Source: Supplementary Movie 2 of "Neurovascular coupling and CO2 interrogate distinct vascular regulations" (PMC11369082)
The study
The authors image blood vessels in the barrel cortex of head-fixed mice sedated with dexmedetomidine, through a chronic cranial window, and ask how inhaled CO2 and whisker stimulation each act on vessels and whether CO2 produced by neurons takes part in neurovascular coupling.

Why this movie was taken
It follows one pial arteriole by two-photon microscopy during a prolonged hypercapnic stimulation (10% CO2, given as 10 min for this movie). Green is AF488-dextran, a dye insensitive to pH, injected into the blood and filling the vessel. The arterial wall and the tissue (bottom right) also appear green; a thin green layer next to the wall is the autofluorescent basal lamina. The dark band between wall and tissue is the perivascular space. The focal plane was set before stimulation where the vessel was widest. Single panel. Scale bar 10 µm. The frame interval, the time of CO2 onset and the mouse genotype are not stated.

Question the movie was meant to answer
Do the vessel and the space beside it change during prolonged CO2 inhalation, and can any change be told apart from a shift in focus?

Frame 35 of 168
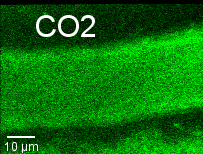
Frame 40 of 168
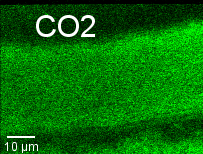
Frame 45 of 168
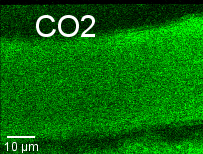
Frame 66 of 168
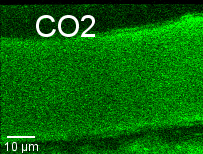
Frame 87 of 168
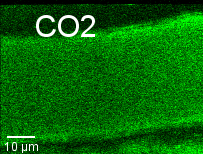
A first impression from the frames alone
Asymmetric recovery: the vessel ends displaced toward the parenchyma, with one wall back at baseline and the other not. Seen: after CO2, at and beyond the bend, the wall facing away from the tissue is back near its resting position. The tissue-facing wall stays roughly 4 µm closer to the parenchyma, so the space there reopens only partly. Before the bend the residual is shared between the walls, with the far wall also still outward. The bend in the tissue-facing wall also looks sharper than at baseline. A uniform loss of tone in a vessel with a fixed centre line would leave both walls displaced similarly. Inference: dilation may have moved or lengthened the segment within its space, tone may have recovered unevenly around the circumference, or the final plane may differ. A lasting change of position would mean that reduced perivascular width after hypercapnia is not simply residual dilation.

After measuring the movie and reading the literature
Brain vessel seems displaced after carbon dioxide exposure
In one brain artery, one side looks back in place after CO2 ends and the other does not, but the surrounding tissue in the picture shifted during the same few frames and the vessel was still about 11-17% too wide, so a real change in the vessel's position cannot be separated from movement of the view.

When CO2 is withdrawn, this one arteriole narrows quickly but incompletely. Beyond its bend the wall facing away from the tissue is back at its resting image position (0.0 px), while the tissue-facing wall stays 11.2 px, about 4 µm, nearer the parenchyma; before the bend the residual is shared, -4.5 and +5.9 px. The offset survives different thresholds and a baseline null of about 1 px. The first reader saw it correctly, including the sharper bend.

The test that would decide its cause, a z-stack, does not exist. What can be tested is whether the view moved. It did: landmarks on both sides of the vessel shifted about 6 px, 2 µm, along its axis; imposed shifts were recovered exactly. Landmark contrast fell, suggesting but not proving a depth change.

Timing narrows the story. At full dilation each wall beyond the bend had moved about 20 px and the centre line had not moved (-0.1 px). The centre jumped 5.7 px only during re-narrowing, in the same averaged frames as the landmark shift. So the offset did not build up during dilation. Whether the field moved the vessel's image, or the narrowing vessel pulled on the tissue, is not resolved.

How much does the shift explain? Symmetric residual dilation of 2 µm per wall misfits by 4.36 px. The full displacement seen at the landmarks lowers this to 1.75 and the centre offset from 5.6 to 1.7 px. But that is generous: tissue is also pushed outward by the vessel, about 0.23 px per px of wall movement, so part of its vertical shift is deformation. Using only the shared along-axis shift, 4.4 px remain. Between 0.6 and 1.6 µm is therefore unexplained by motion seen in the plane; depth, tilt or true movement of the artery could supply it. The outline does prefer more axial shift than the tissue shows, which counts against a pure field shift. Uneven tone is not required, but is not excluded.

The effect appears in 1 of 1 prolonged-CO2 movies and 0 of 2 brief-CO2 movies, a weak control. The paper neither plots nor discusses recovery after prolonged CO2, and in review the authors concede that z movement cannot be excluded here. Narrowing of perivascular space with hypercapnic dilation is published, as is tissue deformation by arterioles. I judge artefact plus incomplete re-narrowing somewhat more likely than not (0.55), with real repositioning a live minority reading.

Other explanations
(a) The artery slid, tilted or lengthened within its space as it re-narrowed. For: 1.7-4.4 px (0.6-1.6 µm) of centre offset survives correction; free fits prefer an axial shift of 10-14 px with tilt (19-26 without) vs 5-7 for tissue; lumen brightness step +11 px; sharper bend; offset coincides with re-narrowing. Against: axial shift trades off with tilt; the step may be an optical shadow; depth uncontrolled. About 0.3 as a substantial part.
(b) Tone recovered unevenly around the circumference. For: raw wall positions; even after correction the tissue wall stays further out (+7.1 to +10.1 vs -1.3 to -4.3 px). Against: centre shift plus equal dilation fits to rms 0.8-1.2 px; not testable in one plane. About 0.08.
(c) Depth change alone. For: spots dimmed, bend contour changed. Against: clear in-plane shift, equal wall sharpness. About 0.05; as a contributor it is untested.
(d) Noise or averaging artefact. Against: stable over frames 156-168, several thresholds, null about 1 px. About 0.02.

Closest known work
Nearest: PMC12927245 (opened, passages): hypercapnia enlarges mouse pial and penetrating arteries and shrinks their perivascular spaces (17 subarachnoid and 12 penetrating arteries). Same: dilation at the expense of the space. Differs: static 5% CO2 vs normocapnia; no recovery or wall-by-wall position in passages read. Left as new: only the possible centre-line offset after re-narrowing, n = 1 and not separated from view movement.
PMC9941497 (opened, passages): sleep-state dilation narrows the space around penetrating arterioles, enlarging on awakening. No lasting offset in passages read.
PMC7441569 (opened, passages): arteriole dilation deforms nearby tissue in mice; precedent for the tissue y-shift here. Not CO2.
PMC10351203 (opened, passages): pial perivascular spaces are asymmetric at rest. Anatomy only.
Searches found no report of a lasting pial arteriole displacement after hypercapnia.

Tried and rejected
First edge tracker failed at some plateau positions because the CO2 label, scale bar and dim lumen broke thresholds; final fits use unlabelled frames at x 40-196, and plateau symmetry uses only the two right-hand bands. My earlier claim that field movement explains most of the asymmetry was narrowed: the tissue y-shift tracks dilation. Rejected: 'far wall fully recovered' in the tissue frame (1.3-4.3 px outward beyond the bend); offset built up during dilation (plateau centre -0.1 px). Axial shifts of 19-26 px without tilt are poorly constrained. Spot tracking at plateau unusable (correlation <0.4).

